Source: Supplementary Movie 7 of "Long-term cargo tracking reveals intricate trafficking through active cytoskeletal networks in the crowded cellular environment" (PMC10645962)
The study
The authors use label-free interferometric scattering (iSCAT) microscopy to follow many unlabelled cargos at once in living COS-7 cells (monkey kidney fibroblast line), and build maps of where cargos travel.

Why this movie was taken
It is half of a drug test on one cell type; Movie 6 shows cargo dynamics before, and this movie after, treatment with 2 µM nocodazole, which blocks microtubule polymerisation. It is not a direct camera image: time-differential processing picks out moving cargos (faster than about 200 nm/s) from images taken at 50 Hz, and each frame is a density map. Colour gives the cumulative number of cargo localisations per pixel, apparently from dark blue (few or none) to red (many). Single panel, 18 frames; the printed clock runs from 28 to 45 min, about 1 min per frame. Whether the clock counts from drug addition or from the start of recording is not stated here, nor are the integration time per map and the scale bar length.

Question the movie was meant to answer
How is cargo traffic distributed in a cell treated with nocodazole, and how does it compare with traffic before the drug?

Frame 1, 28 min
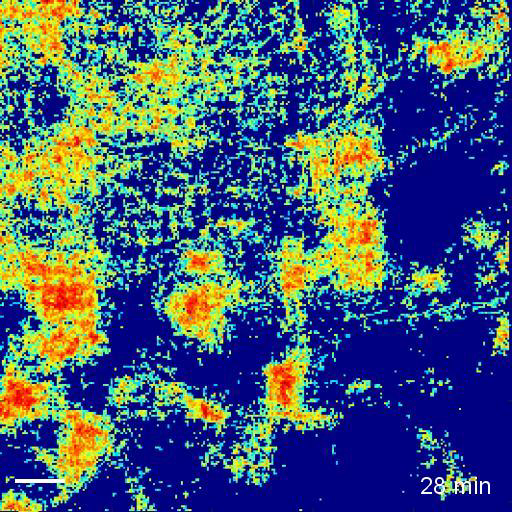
COS-7 cells carry vesicles, endosomes, lysosomes and other cargo through a crowded cytoplasm. Kinesins and dynein normally haul these cargos along microtubules at roughly a micrometre per second, while myosins and actin drive or restrict shorter movements. Nocodazole binds tubulin dimers and blocks polymerisation, so dynamic microtubules shrink without regrowing, whereas a stable subset resists the drug; in COS cells kinesin-1 prefers stable, acetylated tracks [PMC2749942]. The experiment asks where cargos can still move as those tracks are lost.

In this map, which appears to pool about three minutes of detections, moving cargos are concentrated in compact, densely visited pockets, several separated by almost unvisited cytoplasm. Elsewhere, they spread through a diffuse, mottled region whose short streaks largely follow a fixed grid also present before the drug, so they should not be read as tracks. A few thin, linear trails still cross the sparse areas, probably along surviving microtubules, although actin bundles could also guide them. The pre-drug maps instead show long, curved routes converging on junctions, a pattern largely missing here, which fits disrupted long-range transport.

Compact hot pockets also occur before the drug, so a pocket alone is not a nocodazole effect. In each, cargos probably shuttle locally, perhaps caged by actin or organelles and jostled by actomyosin; a few cargos detected repeatedly would look the same as many. The voids need not be empty, because the filter removes stalled or slow cargos; some may be organelle-occupied or lie outside the cell.

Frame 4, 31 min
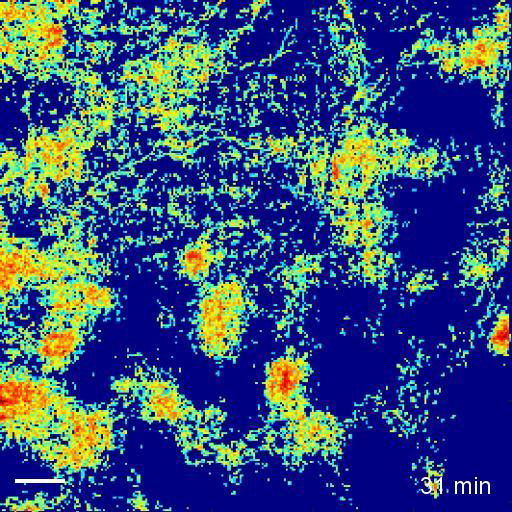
Cargos keep moving inside confined domains while the domains shift and reshape over minutes. Those changes are already present at 30 min: about 99% of the places visited at 31 min were visited in the previous map, so this map adds almost no new traffic, and its overall thinning reflects missing detections rather than cargo slowing.

By 30 min the central pocket has elongated and moved about half a scale bar, filling along one flank as the other empties, while the dense pocket below it has stayed put. A new busy area has formed beside that fixed pocket, and a spur of traffic opens from the column's flank into the neighbouring void. Even relative to the rest of the field, traffic has thinned in the lower column and in the once-hot left cluster. A cargo running straight at the 200 nm/s cutoff would cover 36 µm in three minutes, so the small shift suggests mostly back-and-forth motion within a domain. Cytoplasmic flow or actomyosin contraction may carry the domain along, but successive maps share about two thirds of their data, so cargos stopping on one side and starting on the other would also look like drift.

Directed transport has not vanished. A long, curved trail crosses the mottled region, and thin trails run to the upper edge, both clear from 30 min; they probably mark surviving microtubules, newly used or simply unmasked. A faint linear route toward the right edge, last seen at 29 min, has gone, through track loss or lack of passing cargo.

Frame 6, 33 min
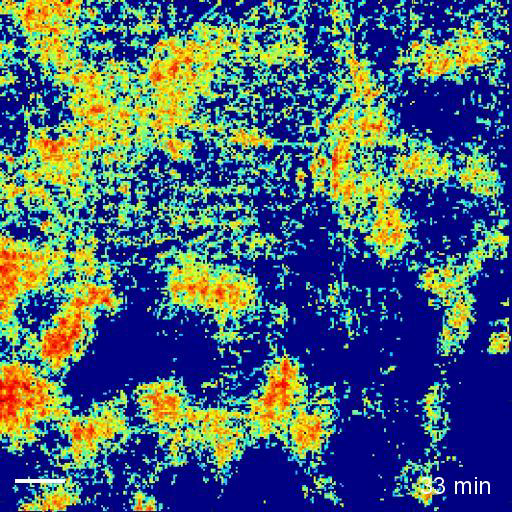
The cargo domains are fusing and linking up rather than dispersing, so nocodazole-treated cytoplasm still supports plenty of fast movement, mostly local. The central pocket and its small, dense neighbour meet by 32 min and now form one broad domain, although the 32 min map carries about two minutes of new traffic, so the meeting was less abrupt than it looks. Cargos in the lower pockets now share a nearly continuous band. The collective displacement fits contents carried by cytoplasmic flow or actomyosin contraction, although cargos swapping between neighbouring pockets could look similar.

Traffic is somewhat denser across the upper mottled region than at 30 min, and the spur on the column's flank has thickened toward a second patch. Meanwhile the arm that joined the column to the cytoplasm beside the central pocket has emptied to about a third of its 30 min density. This is real redistribution or slowing below the speed cutoff, because it exceeds the field-wide dip at 31 min and continues after density recovers.

The long curved trail no longer stands out, but a short, straight route now reaches the column. Cargo probably still uses some tracks intermittently, whether surviving microtubules or actin bundles.

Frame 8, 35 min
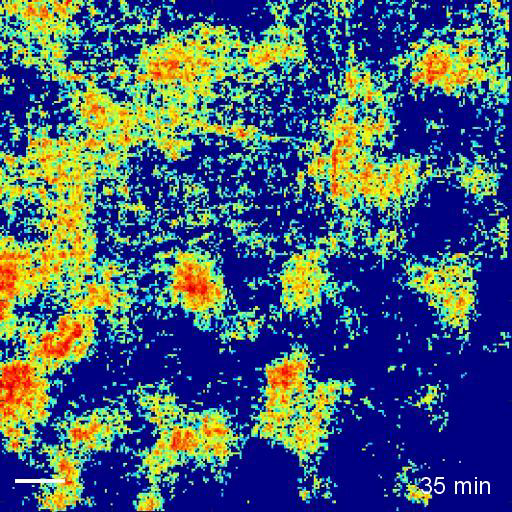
The cargo domains are now separating again, so the fusion seen at 33 min was a temporary contact rather than lasting coalescence. Within two minutes, cargos in the broad central domain concentrate into its left half as a compact, heavily visited core, while the right half thins and then empties. The lower band has also split. With long-range tracks impaired, cargos may be gathered and released by actomyosin contraction or cytoplasmic flow, though neither is visible here.

A pocket builds up abruptly at 34 min between the central domain and the column. It largely reoccupies the place where the column's side arm was busy at 28-30 min and which had almost emptied by 33 min, so this cytoplasm seems able to host traffic repeatedly. No dense path feeds it, so cargos already there may have sped past the detection cutoff or entered the imaged plane, although fast arrivals could leave little trace.

The column loses its lower lobe as traffic thickens along the spur beside its middle. The straight route into the column persists, slightly tilted and now clearer, with fresh straight stretches added at 35 min. That favours a lasting track, probably a nocodazole-resistant microtubule or an actin bundle.

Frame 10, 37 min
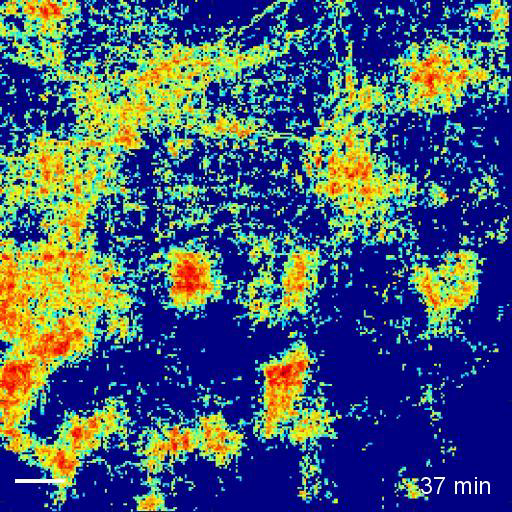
Cargos on the left are spreading into one continuous busy territory while those elsewhere stay confined. The unvisited gap between the large left mass and the hot crescent below it fills progressively over two minutes, as the crescent loses its sharp outline. This could be cargos invading the gap, or slow ones there speeding past the cutoff; a relaxing actin barrier would allow either. Meanwhile the central core barely moves, so the displacement that carried it earlier has largely paused, and the pocket beside it narrows.

Some cargos still follow tracks. The straight route into the column has persisted, with fresh straight stretches again at 37 min, and a pair of fine oblique trails appears at the upper edge within the last minute. They run nearly parallel to trails that crossed the same corner at 30-31 min. With polymerisation blocked, that favours cargo re-entering existing tracks, either surviving microtubules or actin bundles, over newly grown microtubules. In the column, a sharp vertical streak has dissolved into a compact patch; it ran along the pixel columns, so a switch from aligned to less directed movement is possible but not secure.

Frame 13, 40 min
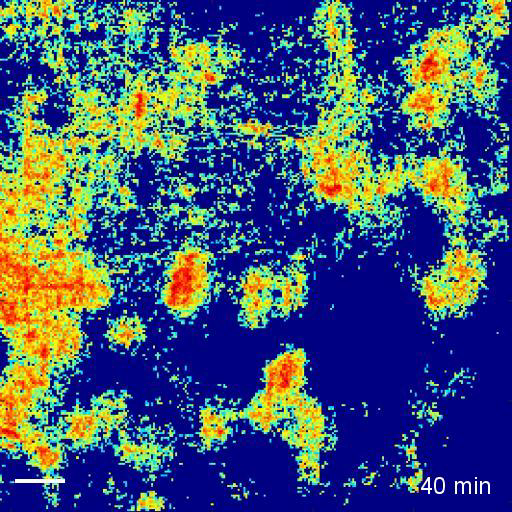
Moving cargos link up again on the right side of the cell while those elsewhere stay in pockets. Beside the column, a faint patch present at 37 min fills in steadily where it stands, and by 39 min a busy bridge joins it to the column. A spur had already reached sparsely toward this place at 32-35 min, so the link is re-forming, now with a much denser patch at its end. Sparser traffic then runs from the patch toward the pocket below. In-place growth suggests that cargos there sped past the cutoff or were let in as an actin barrier loosened, though the map cannot show travel direction. The column's upper stretch also thickens to the upper edge, and the domain near the bridge splits into two foci.

On the left, the shared territory stays dense while a small pocket separates from its flank. Local gathering and release therefore continue side by side, possibly through actomyosin.

The oblique trails at the upper edge vanish at 40 min, exactly when one minute's worth of traffic would leave a three-minute map. They therefore record a brief burst of passages, and their loss means no later cargo followed them, not necessarily that the track broke. The straight route into the column gains fresh stretches at 39 min and shows several parallel strands, which would fit a bundle of microtubules or actin, although their alignment with the pixel rows could be a processing effect.

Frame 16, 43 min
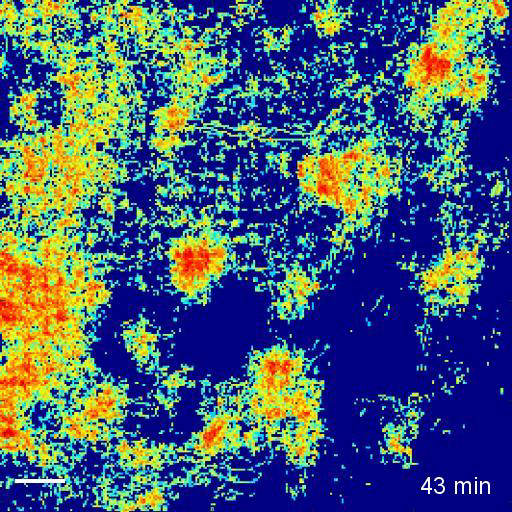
Cargos lose the right-hand connection present at 40 min while joining up along the lower side, so links between domains keep forming and failing within minutes. The column's upper stretch thins first; then the bridge thins and the patch beside it disperses, leaving a compact busy core at the column's base. Below, the paired pockets join and a dense focus forms in the smaller one during the last minute. The central core rounds up as it moves by nearly half a scale bar without dispersing, so a domain can be carried as a unit or its cargos can shift together; actomyosin is a plausible driver but is not seen here.

Some cargos may still make directed runs. Fine, curved, roughly parallel trails appear beneath the lower pockets at 43 min, perhaps along surviving microtubules or actin bundles, although nested arcs beside a dense pocket could also come from interference rings. The straight route still shows, and its strands tilt and bend across pixel rows, making a pure processing artefact less likely; however, its last fresh straight stretches arrived at 41 min, so by now the map mostly holds earlier passages. Short oblique streaks also enter the large void beside the lower pockets, hinting that at least part of it is cytoplasm rather than space outside the cell.

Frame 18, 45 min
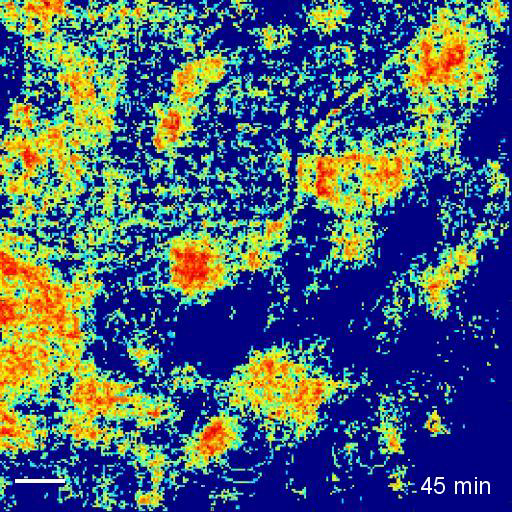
Cargo traffic stays patchy to the last frame, while both domains and routes keep turning over. The straight route used since 32 min disappears at 44 min, as its last passages leave the three-minute map; either its microtubule or actin track is lost or cargo has stopped using it for a few minutes. Over the same minute, faint oblique strands toward the upper-right pocket become distinct and sharpen by 45 min, so cargos probably still make directed runs on a surviving track. The curved trails beneath the lower pockets are almost the same visited places as at 43 min, so they are a retained record and do not show continued use.

Cargos in the column's base spread sideways and link toward that upper-right pocket, re-occupying the place where the earlier bridge stood. The pocket between base and central core disperses, while traffic builds beside the core, whose dense centre barely changes. On the left, a busy tongue grows from the lower mass into sparse cytoplasm as the upper territory breaks apart. Actomyosin remodelling could drive this, but was not tested here.

Short paths and a tiny pocket, ring-like at 44 min, now occupy parts of the large void, strengthening the case that those parts are cytoplasm; the ring could be one cargo circling or a jostled large vesicle.

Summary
COS-7 cells normally haul cargo along microtubules with kinesin and dynein, while actin and myosin move or confine it locally. Nocodazole stops microtubules regrowing, so dynamic ones should be lost while stable ones last longer [PMC2749942].

From 28 to 45 min, cargos kept moving, mostly within patchy domains a fraction of a scale bar to a few scale bars wide. These domains repeatedly joined and separated: the central pair merged by 32-33 min and became a compact core by 35 min, the left territory filled in by 37-38 min, and a right-hand bridge, sparse at 32-35 min, became dense by 40 min, failed by 43 min and was partly rebuilt by 45 min. The pocket below the core stayed put until it broadened at the end; the core wandered by less than one scale bar.

Each map appears to pool about three minutes, so successive maps share most of their data and a single passage shows in three. The map at 31 min lacks nearly all new detections, so its thinning is not biological. A straight route was used repeatedly from 32 to 41 min and remained visible to 43 min; oblique trails at 37-39 min were one brief burst. Surviving microtubules or actin bundles probably guided the straighter routes. The maps show neither filaments nor forces.

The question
In the treated cell, fast cargo is unevenly distributed: dense pockets and a large left territory coexist with mottled, sparsely visited cytoplasm and nearly unvisited gaps. Thin routes are few.

Movie 6, the pre-drug map (0-20 min), looks different in organisation rather than amount. Cargo there follows long, curved routes that converge on junctions, beside a dense corner. Oblique linear stretches about one scale bar long are, on average, roughly 4-12 times rarer after nocodazole, depending on how strict the test is. The area visited by fast cargo is about the same (43% before, 46% after). Nocodazole treatment therefore goes with loss of long routes and a shift to local motion, without abolishing fast movement or probably all directed runs.

This is one recording of each condition. The clocks suggest one continuous experiment with the drug added between the movies, but that is an inference. Compact hot pockets and a fixed fine grid in the mottled areas occur before the drug too. Unvisited areas may hold slow or stalled cargo, and density counts repeat visits.

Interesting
1. Some places hold traffic for many minutes or regain it after emptying (lower pocket throughout; the pocket beside the core at 28 and 35 min). They could be actin cages, organelle-bounded compartments, or the densely packed, collectively moving cargo packets described in the study's supplement. A compact pocket also persists for several minutes before the drug. Label actin, lysosomes and Golgi, then add latrunculin.

2. Domains join and separate within minutes, but the broad traffic pattern changes about as fast over four to six minutes before the drug, so this turnover is not evidence of raised contractility. Microtubule loss does release GEF-H1 and activate RhoA in other cells [PMC7399486], and in fibroblasts small-scale vesicle motion depends strongly on myosin II but hardly on microtubules [PMC6125338]. I have moderate confidence that myosin II sustains the local motion and low confidence that the drug increases it; inhibit myosin II or ROCK and follow single cargos.

3. Routes reappear despite blocked polymerisation: the 37 min trails run nearly parallel to ones at 30-31 min, favouring reuse of existing tracks. The curved arcs at 43 min are less certain, since interference rings could mimic them. Correlate trajectories with labelled acetylated tubulin and actin, and compare the raw iSCAT images.

